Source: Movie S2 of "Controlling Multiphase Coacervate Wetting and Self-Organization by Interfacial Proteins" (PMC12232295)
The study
The authors work with cell-free droplets (coacervates) as models of biomolecular condensates. Two coacervate types are prepared separately and mixed: UTP with oligo-arginine (UTP/R10) and UTP with poly-lysine (UTP/pLL). Before any protein is added, UTP/R10 forms cores inside UTP/pLL shells. The authors ask how a protein that can sit at droplet interfaces, α-synuclein (αSyn), affects the architecture of these droplets and their interactions.

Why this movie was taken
It follows a population of UTP/pLL/R10 droplets after αSyn (10.7 µM) is added. Confocal fluorescence, single merged panel. Green: FAM-labelled R10, which is present in both coacervate phases and is used to label UTP/R10. Red: αSyn labelled with Alexa Fluor 647. The slide surface is coated to limit droplet spreading. The printed clock (min:s) runs from 00:00 to 19:10 over 116 frames, so about 10 s per frame. Scale bar 10 µm.

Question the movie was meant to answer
How do the shape, contacts and arrangement of the two droplet types change over time after αSyn is added, if at all?

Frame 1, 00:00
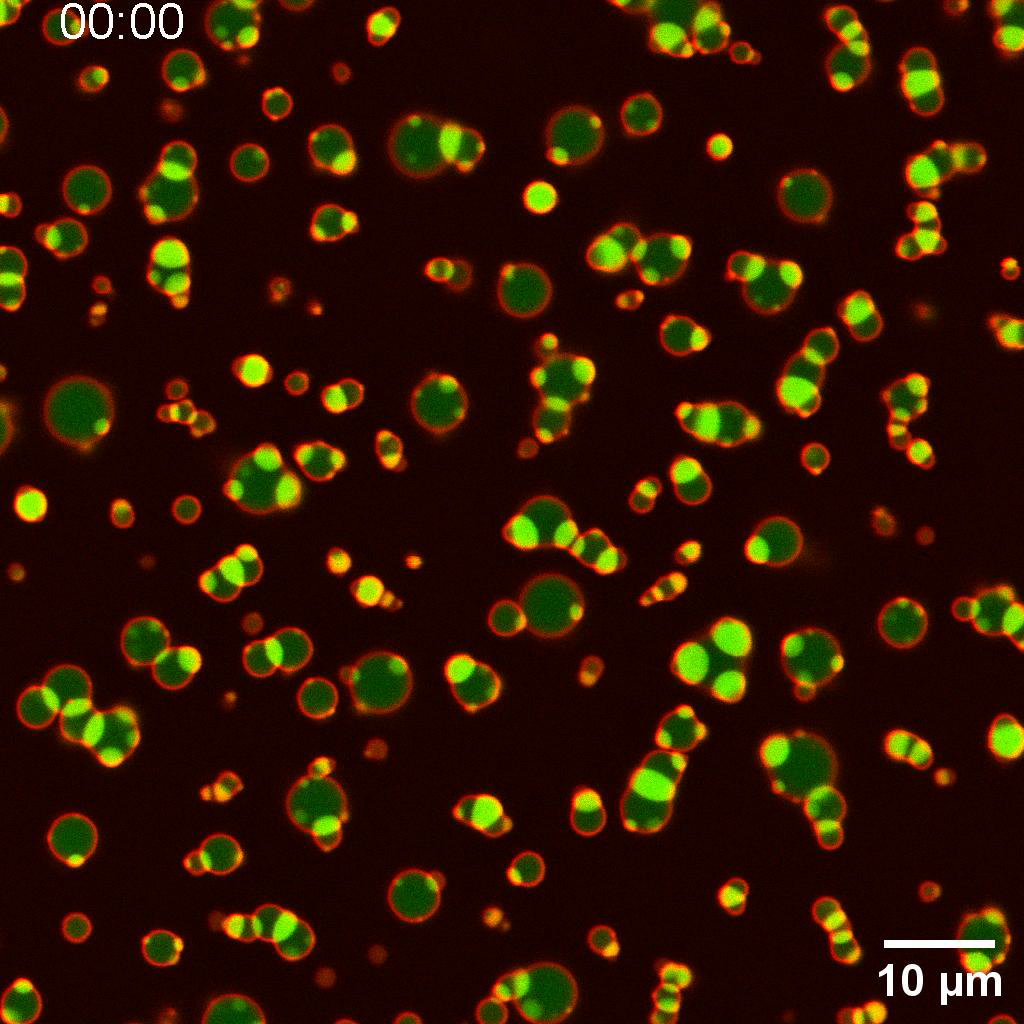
This is a three-liquid system: UTP/R10 coacervate, UTP/pLL coacervate and the surrounding dilute solution. UTP's negative charges hold each polycation in a dense phase, and the two phases stay immiscible. Their arrangement follows the balance of interfacial tensions. Without protein, UTP/pLL wraps UTP/R10, which implies that exposing UTP/R10 directly to the solution is costly. αSyn, amphiphilic with an acidic tail, could shift that balance by adsorbing at the interfaces, and the movie tests whether it does so and how the droplets then rearrange.

At clock zero, αSyn has already reached the droplets. It lines their outer surfaces, most strongly where UTP/R10 faces the solution, and it has also entered the UTP/R10 phase, where its signal is several times that of the surroundings. UTP/pLL interiors exclude it, and the internal boundaries show only a step between the two phases. The architecture is no longer simply core-shell. UTP/R10, recognised by its concentrated FAM-R10, sits in many droplets as caps or lobes bulging outward, which is partial wetting. Some UTP/R10 domains bridge two UTP/pLL droplets, giving short alternating chains. αSyn has probably lowered the cost of the UTP/R10–solution interface. This movie starts after that switch, but a companion movie from the same authors shows it: αSyn rims the shells first, cores then reach the surface and bulge out within about 2 to 3 min, and αSyn fills the exposed UTP/R10 by about 5 min.

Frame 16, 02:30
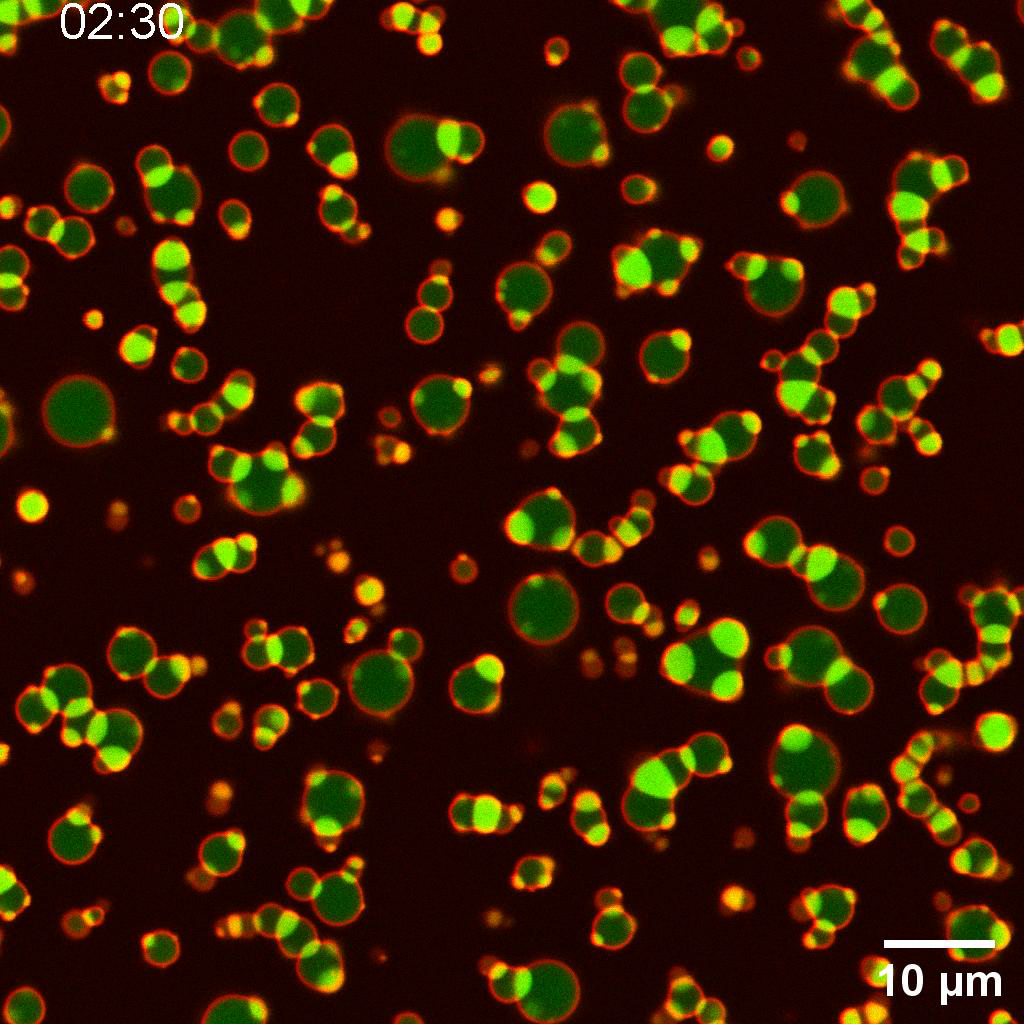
The droplets are now assembling into longer alternating chains, with exposed UTP/R10 acting as the sticky site. Each collision that lets a UTP/R10 cap wet a second UTP/pLL surface replaces some droplet-solution interface with UTP/R10-UTP/pLL interface, which probably lowers the energy. One multi-capped UTP/pLL droplet shows this: a nearly bare neighbour drifts in and docks, and by 02:30 a UTP/R10 lens bridges the two. Another capped droplet picked up a small linker by 00:20, then a larger partner by 00:50, and that chain persists. Extra droplets also enter the plane, probably by settling, and supply more partners: droplets now cover about 29% of the field instead of 22%, so the number of separate objects stays level although they are linking.

Full coalescence is limited but not absent: two neighbouring clusters merged into a compact body within 20 s, so the phases are still fluid. Yet a droplet with three large UTP/R10 lobes keeps them apart throughout. αSyn stays brightest on the outer rims, is also held inside UTP/R10 and remains excluded from UTP/pLL. The rim is consistent with a surfactant-like role, although without a protein-free control the movie cannot show that it blocks fusion.

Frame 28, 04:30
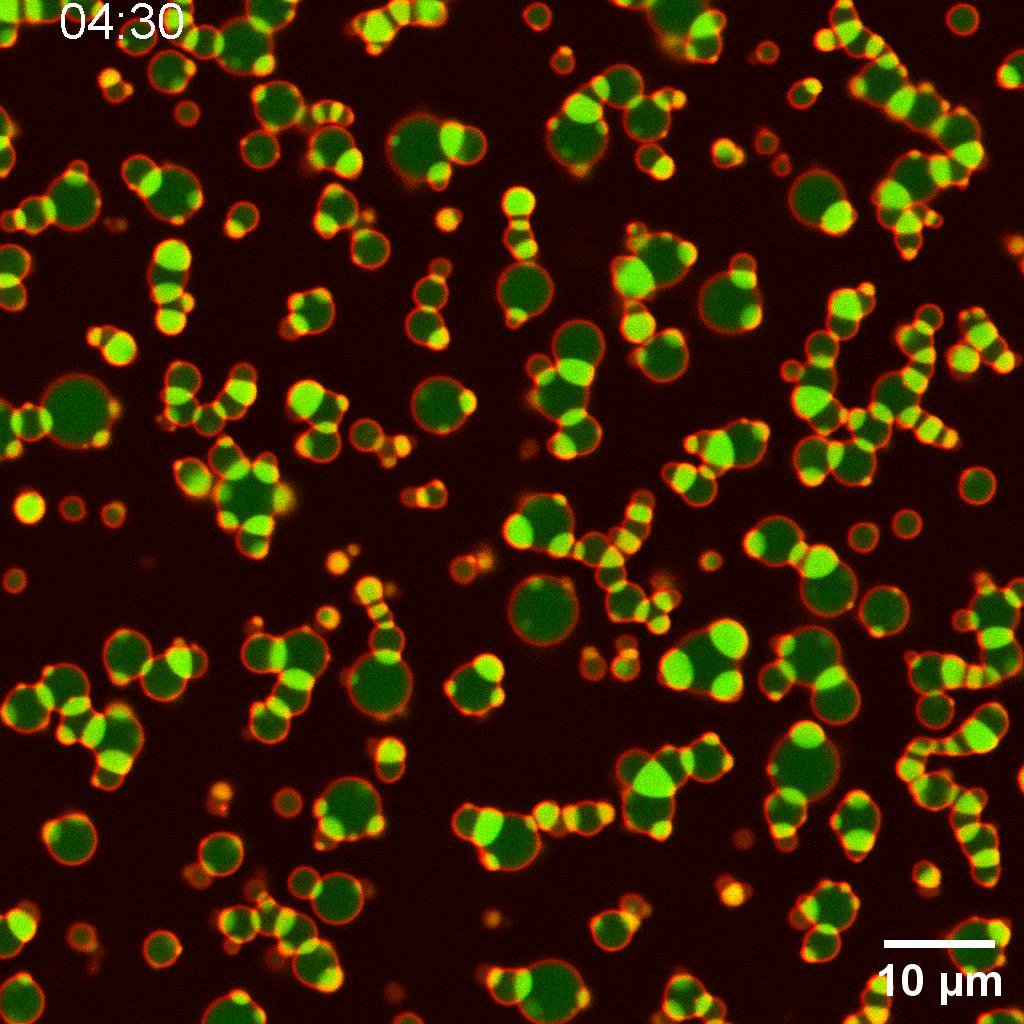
The population is moving from short chains to branched networks, because whole clusters now join each other as well as single droplets. UTP/R10 caps act as sticky patches, and their number on a UTP/pLL droplet sets how many partners it can hold. One many-capped droplet becomes the hub of a star by 04:10, while poorly capped droplets mostly stay single. Two neighbouring clusters and a capped pair link by 03:50, and a short striped rod then docks as a branch. An incoming UTP/R10-rich droplet bridges a cluster and a capped droplet.

Like phases can still fuse: a UTP/R10-rich droplet reaches a capped UTP/pLL droplet at 04:10, and by 04:30 that droplet's cap is clearly larger, so they probably merged. Yet most joints keep their alternating order and bent shapes, and the three-lobed droplet is unchanged. αSyn still lines outer surfaces, probably favouring partial wetting over engulfment, so linking outpaces rounding up.

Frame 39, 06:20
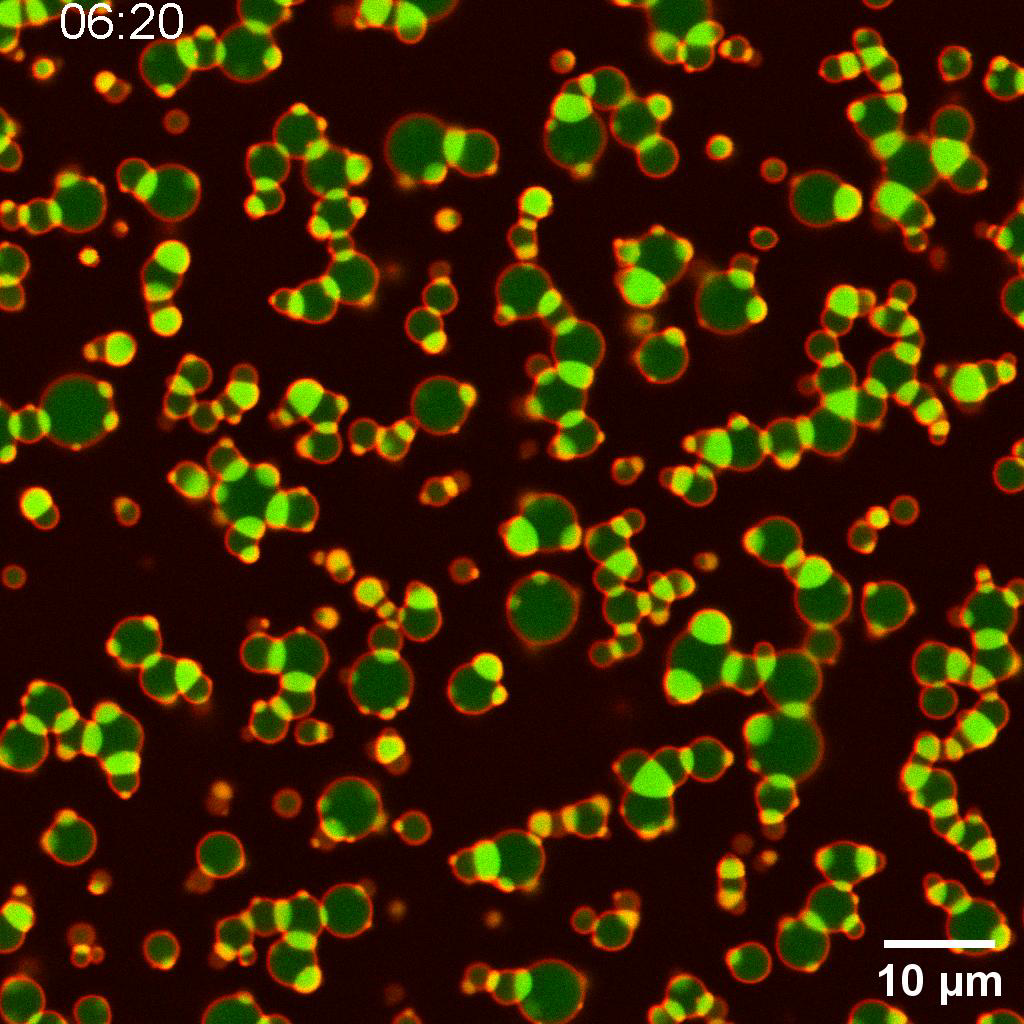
Linking continues, but the networks now also compact locally by fusing like phases. The three-lobed droplet finally joins: by 05:10 one lobe wets a neighbouring cluster's small UTP/pLL droplet and becomes a flatter bridge, while the other two lobes stay separate. In the same cluster, the end UTP/pLL droplet disappears as the large capped droplet arrives, which ends up slightly bigger, so the two UTP/pLL phases probably coalesced. A small droplet then links this assembly to the chain above by 06:20.

Folding of a branched network similarly brings UTP/R10 segments together; by 05:20 they form one shared node wetting three UTP/pLL droplets, and by 06:00 another chain is attached. A nearby striped cluster also gathers its UTP/R10 into a larger body. Contact geometry therefore probably decides the outcome: unlike phases form lasting lenses, while like phases can merge when brought together. αSyn still lines outer surfaces but clearly does not prevent all fusion.

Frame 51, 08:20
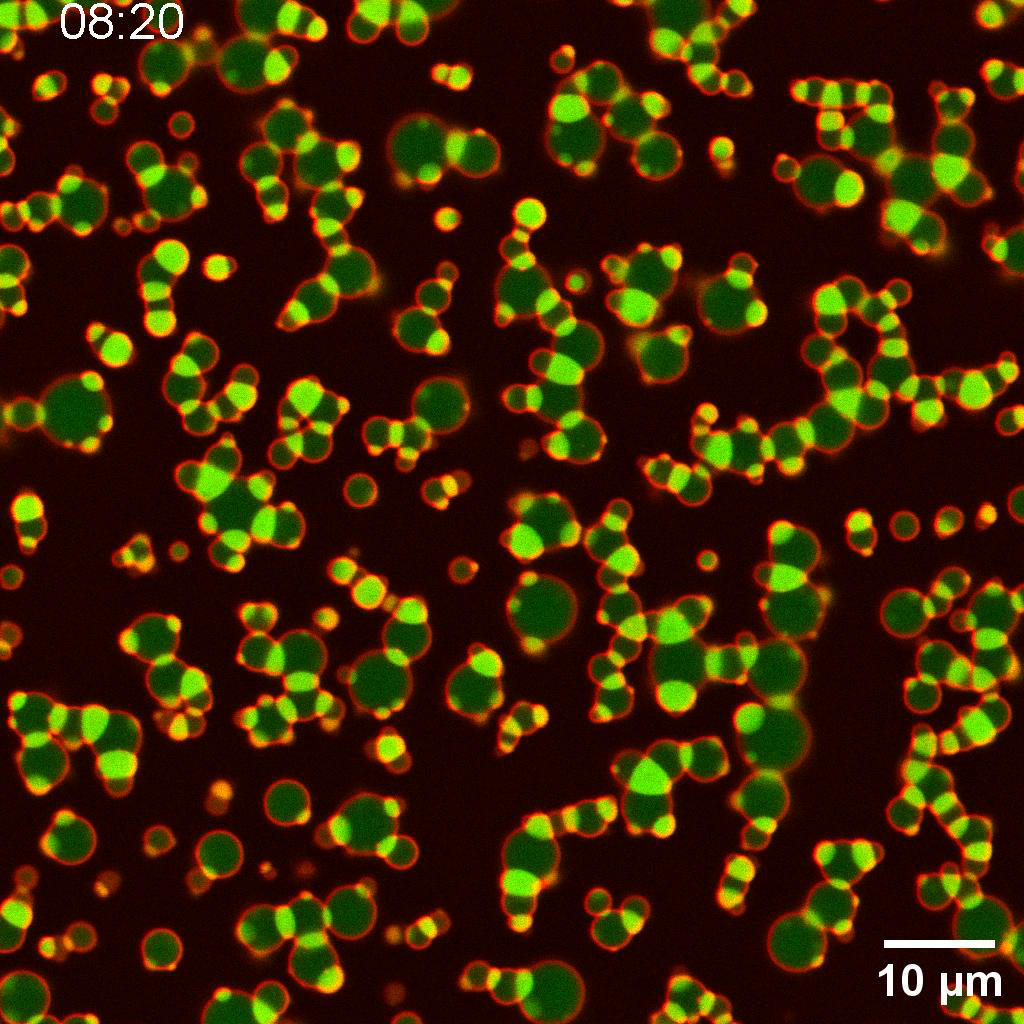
The droplets keep linking into larger networks, but joining is now mostly between existing assemblies. The formerly three-lobed droplet shows this best: its upper free lobe first picks up a small UTP/pLL partner by 07:20, then bridges to the adjacent striped chain by 08:20, while the lower lobe stays separate and free. A large UTP/R10-rich body with its own small chain also docks onto the ring-shaped network by 07:20 and remains.

Joints probably stay fluid enough to pivot: one short chain swings from sideways to upright while its UTP/R10 lens persists. Local fusion accompanies this. On the star, two neighbouring UTP/R10 domains become one shared node wetting three UTP/pLL droplets within about 10 s, between 06:20 and 06:30, and the node is larger still by 07:40. Small UTP/pLL linkers in two assemblies are no longer seen, probably absorbed by larger neighbours, though movement out of plane is possible.

αSyn still marks outer rims. Poorly capped droplets remain mostly isolated, supporting UTP/R10 caps as the adhesive sites.

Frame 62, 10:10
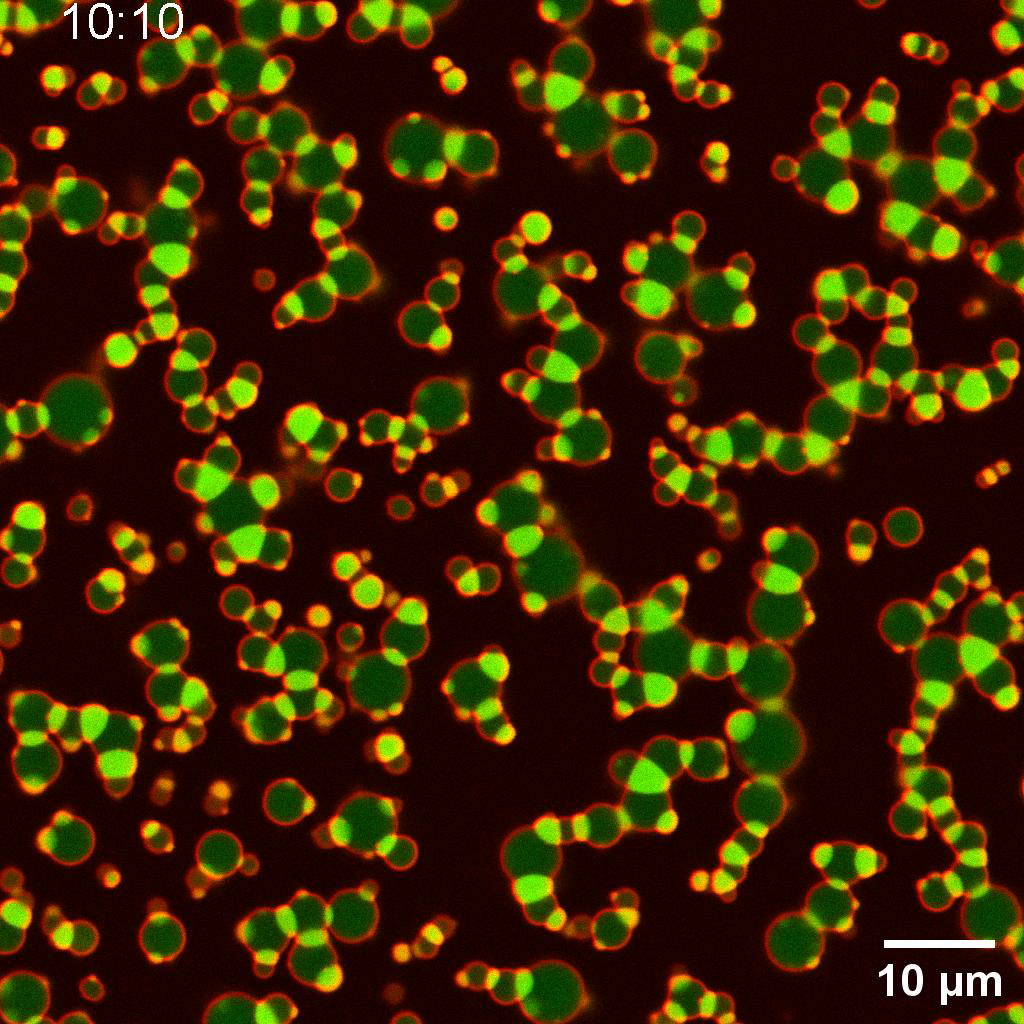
The networks now both merge and close on themselves, while fluid joints let them compact. After staying nearly bare and alone, a large UTP/pLL droplet is recruited between 09:50 and 10:10, when a capped neighbour's UTP/R10 lobe wets it and it joins the adjacent striped network. A UTP/pLL surface can therefore be a passive acceptor; only one partner needs to bring UTP/R10. In the same step, the formerly three-lobed droplet's free lower lobe catches the tail of the chain already held by its upper lobe, apparently closing a ring.

Like-phase fusion accompanies this. In one branched network, two neighbouring UTP/pLL droplets become a single larger one by 09:50, soon after a striped chain links to it. A ring-like cluster similarly collapses around a bigger UTP/pLL droplet, and two UTP/R10 domains on the star probably merge.

Elsewhere, a short rod extends one chain and two assemblies join end to end. αSyn still lines outer rims, and alternating contacts survive this compaction.

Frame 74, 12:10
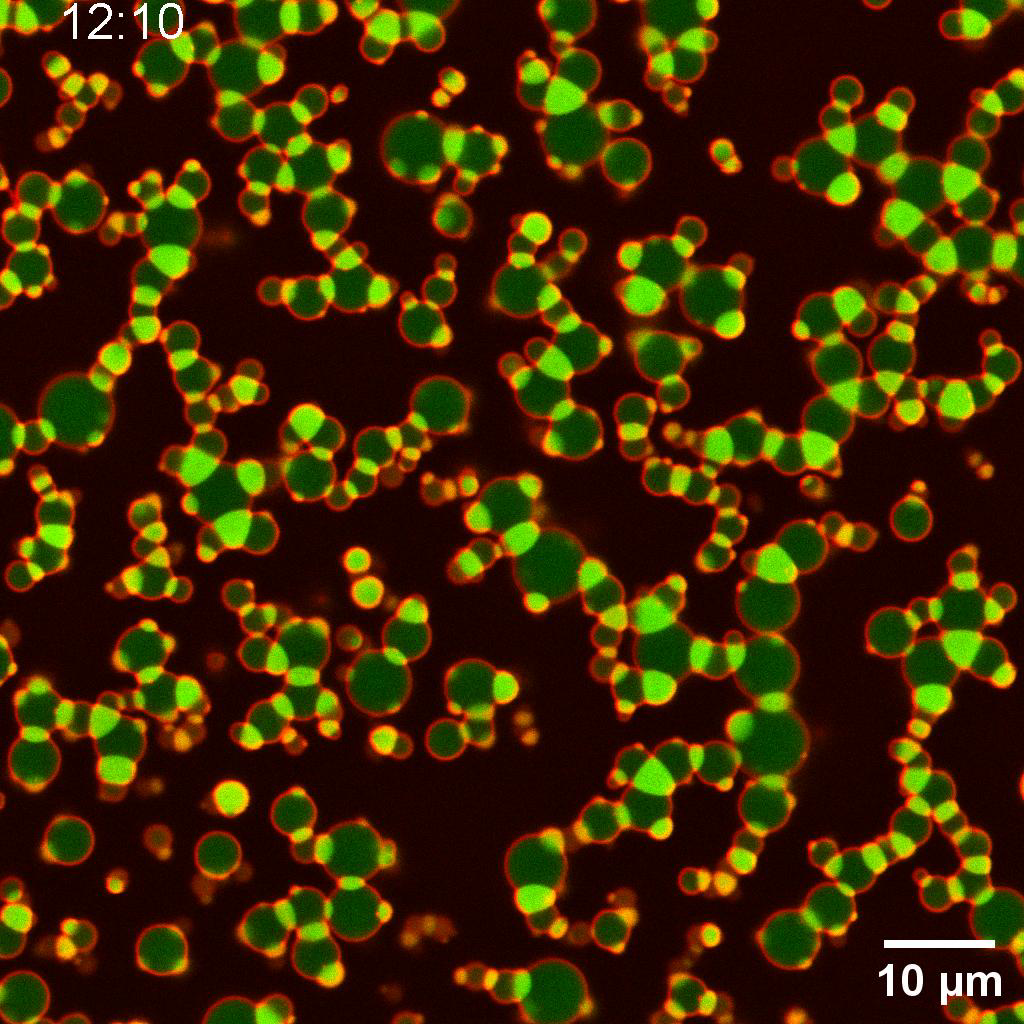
Linking now works mainly at the scale of whole assemblies, with small striped pieces acting as connectors that span the gaps. The star joins the long chain above it, and the two-network gap to its lower left is closed by a short alternating rod that arrives and bridges it by about 11:30. A capped cluster similarly reaches a larger UTP/pLL droplet through a string of small alternating droplets, and at the far side the large branched network and the ring-shaped network become linked.

The large capped droplet first takes up a lone UTP/pLL droplet by 11:50, then joins a four-droplet cluster through a UTP/R10 lens by 12:10. Settling still supplies partners: one UTP/pLL droplet sharpens into focus from 10:30 and later docks.

Several nearly bare UTP/pLL droplets, and a newly arrived UTP/R10-rich droplet, remain single, probably because they have not met a complementary surface. αSyn still lines the outer rims, and most joints keep their alternating order, so linking still outpaces coarsening.

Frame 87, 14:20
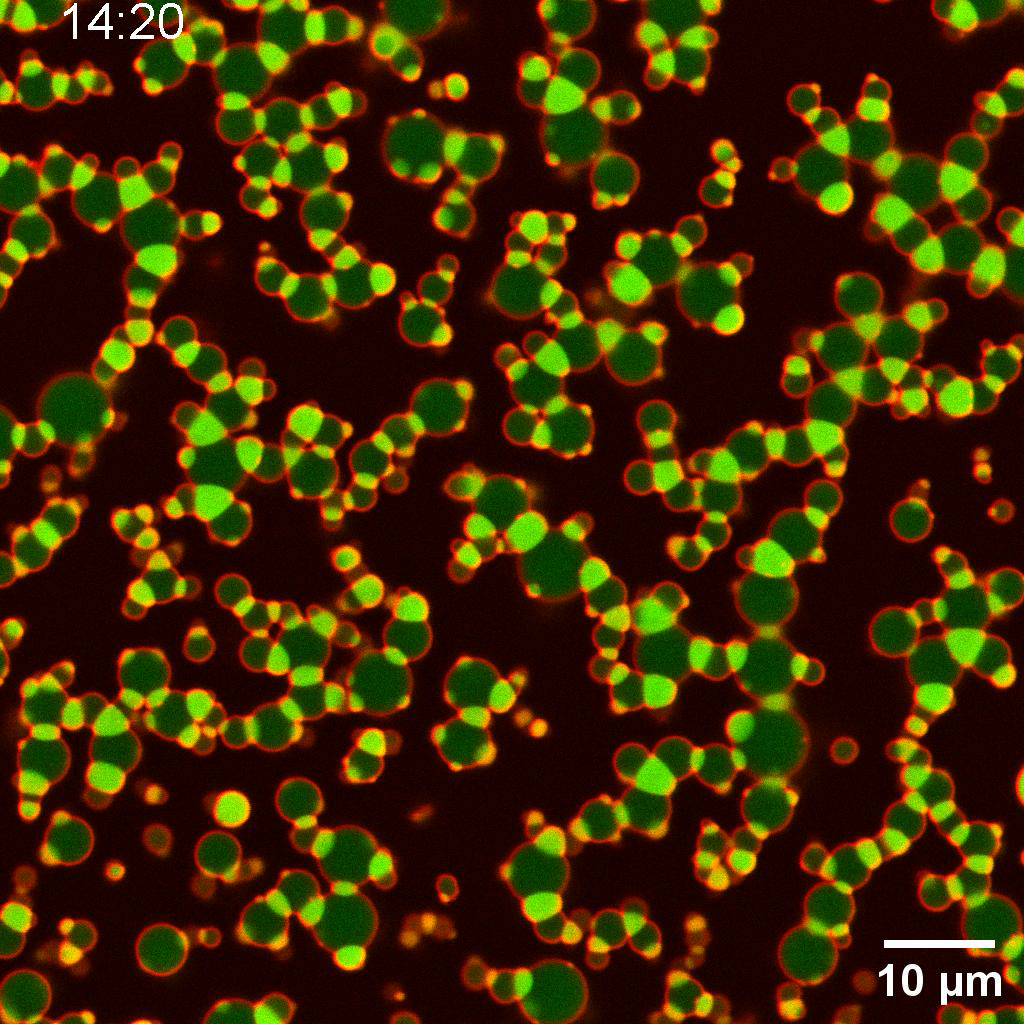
The droplets are moving from linking alone toward compaction, with fluid networks folding as they gain connections. The ring-shaped network shows this best: its open middle, already shrinking, is still present at 13:20, but by 13:40 it has folded so that one UTP/R10 node wets three UTP/pLL droplets. The thin strand tying it to the large branched network dims and blurs in the same step, yet a faint bridge remains in its place. The fold has therefore probably stretched or tilted this link out of the plane rather than cut it.

Assembly joining continues elsewhere. The star connects to the neighbouring capped cluster through a UTP/pLL droplet, a striped chain attaches to the free end of the ring network, and three lower-left clusters become one continuous band. A formerly lone capped droplet docks through a UTP/R10 lens. In one small cluster, two adjacent UTP/pLL droplets appear as a single larger one, probably fused.

αSyn still lines the outer rims. Several nearly bare UTP/pLL droplets and a UTP/R10-rich one remain unpartnered, so adhesion still depends on meeting the complementary phase.

